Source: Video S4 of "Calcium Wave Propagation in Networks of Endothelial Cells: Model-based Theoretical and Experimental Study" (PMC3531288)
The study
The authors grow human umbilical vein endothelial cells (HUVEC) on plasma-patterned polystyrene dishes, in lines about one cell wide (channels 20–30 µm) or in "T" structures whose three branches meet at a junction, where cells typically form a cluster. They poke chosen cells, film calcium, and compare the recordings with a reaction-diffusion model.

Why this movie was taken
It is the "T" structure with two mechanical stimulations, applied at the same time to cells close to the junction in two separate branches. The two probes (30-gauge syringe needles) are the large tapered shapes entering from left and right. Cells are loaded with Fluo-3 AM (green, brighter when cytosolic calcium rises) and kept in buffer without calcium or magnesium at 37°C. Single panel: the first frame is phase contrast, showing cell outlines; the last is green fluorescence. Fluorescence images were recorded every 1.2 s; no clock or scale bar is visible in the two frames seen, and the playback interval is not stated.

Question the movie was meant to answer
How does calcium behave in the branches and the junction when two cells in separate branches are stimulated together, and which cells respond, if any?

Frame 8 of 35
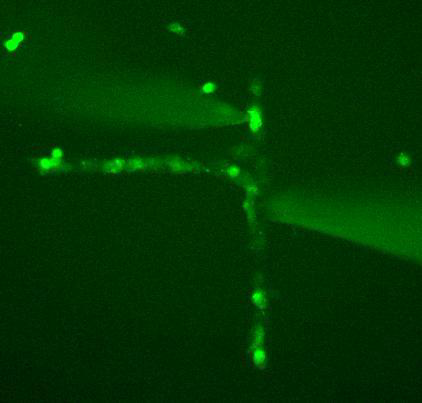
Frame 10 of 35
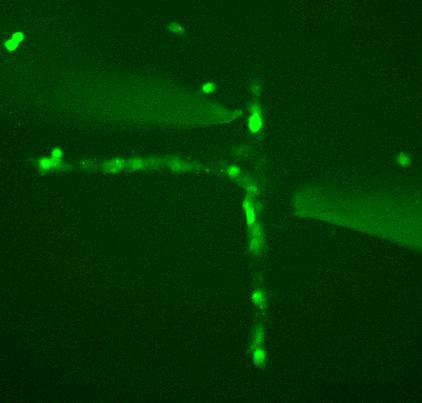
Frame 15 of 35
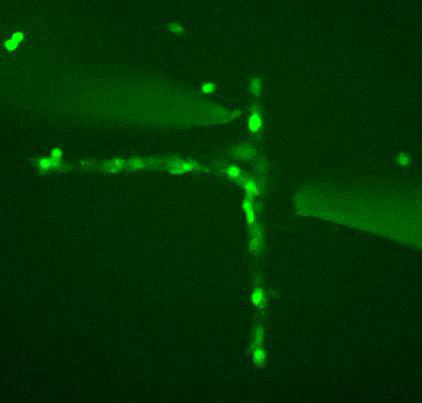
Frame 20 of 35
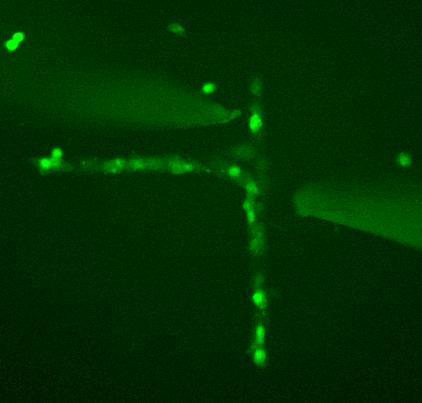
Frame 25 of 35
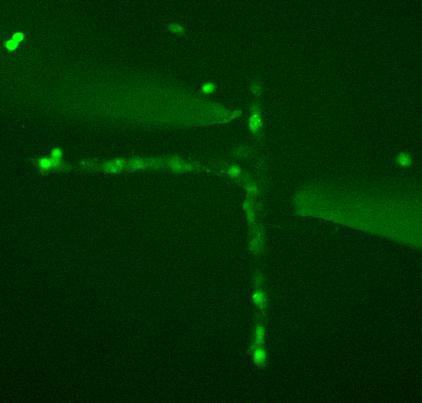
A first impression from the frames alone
Arrival times beyond the gap grow roughly with the square of distance from the long-arm poke, like a diffusing messenger. Frames: the rounded cell rises by frames 12-13, the narrow cell in frames 17-20, and the isolated cell weakly in frames 23-27, about 3-4, 8-11 and 14-18 frames after long-arm contact. By eye, their distances from that poke are roughly 1 : 1.5 : 1.9, so squared distance per frame is similar for all three. Established: diffusion from a point delays arrival roughly with distance squared, whereas a regenerated wave has a nearly constant speed. Inference: one extracellular pulse, such as ATP, could explain all three responses, while the faster junction transit is a separate, contact-borne route. This is only three cells, with rough distances and a weak third response. The faint cell nearest the gap does not fit.

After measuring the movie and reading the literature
Late calcium rises in cells beyond a gap
In one film, three chosen cells brightened later the farther they lay from a poke, but other cells did not fit, only one of ten measured off-pattern objects clearly responded, and the timings cannot tell spread through the fluid from relay between cells.

When two cells near the junction are poked, does calcium stay in the chain of cells, or does a signal also cross the fluid? No inhibitor, flow or cut-chain test is available, so cause cannot be settled. The fit that could be run came out undecided.

The late responses are real in 3 of 3 named cells. The rounded cell beyond the gap half-rises at frame 12.1, the narrow cell at 18.1 and an off-pattern cell at 22.5, after contact near 7.8. The last rises 27% over its fading baseline, stays in place and is not saturated.

The squared-distance rule does not hold up. Moving the assumed poke by 20 pixels shifts the three-cell exponent from 2.4 to 1.5; all seven usable cells give 0.9-1.3. With contact time fixed, constant speed fits the seven better at every source position. Squared distance does win for the three chosen cells at two positions, and for 13 cells when start time is free, but then starts too late. The faint cell nearest the gap half-rises after the rounded cell behind it, which troubles diffusion and relay alike. Its slow ramp makes the order depend on definition: the paper times it before its neighbour.

A fluid-borne signal is possible. The off-pattern cell shows no contact in fluorescence, and estimated diffusion constants are plausible. But only 1 of 4 off-pattern objects in this movie clearly rises, and 1 of 10 across three movies. Several silent ones are saturated or specks and may not be healthy cells; two have unassigned 4-5% bumps. The responder lies about equally far from both pokes, beneath the needle shaft in phase, and a drifting particle in S3 shows the bath moves. Chance firing fits too.

The paper plots late cells beyond the gap in Fig. 12, draws them as touching and explains the wave by gap junctions, citing earlier work for this. It does not plot the off-pattern cell. Late S3 cells are called individual firing events. Its times imply about 2.2 s per movie frame.

The two-route idea is known in astrocytes and reported for injured endothelium; the group's companion paper could not be opened. What is left is one off-pattern response of untested cause. Timing confirmed, diffusion law undecided, novelty small. Apyrase, with isolated cells at set distances, would decide it.

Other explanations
Likelihoods are not exclusive, because different cells may have different causes.
1. Relay through contacts or thin processes, for the in-line cells (about 50%). For: the paper outlines touching cells here; constant speed fits as well or better for all seven; cell-to-cell delays are called highly variable. The paper's own times, 6.1, 7.3 and 15.8 s for cells 25, 26 and 27, run in order along the arm. Against: by my half-rise the faint cell lags the rounded one (15.6 v 12.1), though it is a slow ramp, so order depends on the onset definition. It cannot explain the off-pattern cell without unseen contact.
2. Individual firing (about 25% for the off-pattern cell). For: the authors report such events in S3; 1 responder in 10 objects fits chance. Against: the rise follows a poke, but once only.
3. Needle-driven flow, shear or touch on that cell (about 15%). For: the needle shaft covers its position in phase and a particle drifts through S3. Against: a delay of about 15 frames.
4. Upper poke as its source: 159 px away against 150 px from the long-arm poke, so not separable.
5. Artefact (under 5%): drift, lamp change and saturation checked.

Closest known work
Nearest opened in full-text passages: PMC5640625. Poked astrocytes show a fast gap-junction wave nearby (22.6 um/s) and slower distal transients by extracellular ATP (9.3 um/s), with ATP-sensing cells responding about 100-300 um away. Same two-route idea; different cell type, and it has drug tests.
Nearest in tissue: PMC13738708 (only an abstract-length record was available). Laser-injured endothelium: first ring blocked by carbenoxolone, farther spread needing ATP, kinematics consistent with ATP diffusion. That is essentially the proposed reading.
PMC4686426 (opened): wound calcium response inhibited by apyrase in epithelial cells.
PMC4873241 (opened): patterned endothelial networks, histamine, gap-junction oscillations.
PMC5553643 (not opened, abstract opening only): poked microglia, nucleotide-mediated wave.
PMC3542404 (companion paper, could not be opened): may already test the pathway.
What is left as new: at most one off-pattern cell in one movie of this system responding, cause untested.

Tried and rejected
Squared versus constant-speed fits at three source positions, two onset definitions, fixed and free start: no stable winner. At 20% rise with contact fixed, results are also mixed: three cells 1.53 v 1.05 (constant v squared) at y=205, 1.40 v 1.75 at 215, 1.44 v 2.53 at 225; six in-line cells 1.69 v 1.47 at y=205, then 1.60 v 1.61 and 1.51 v 1.82. Thirteen-cell nearest-source fit: see best explanation; output truncated for the squared fit at y=225. S3 blip at frames 29-30 rejected as a drifting particle. Side-arm bumps of 6-8% not used, being close to baseline error; the 8% end cell was kept in the fits and is weak.

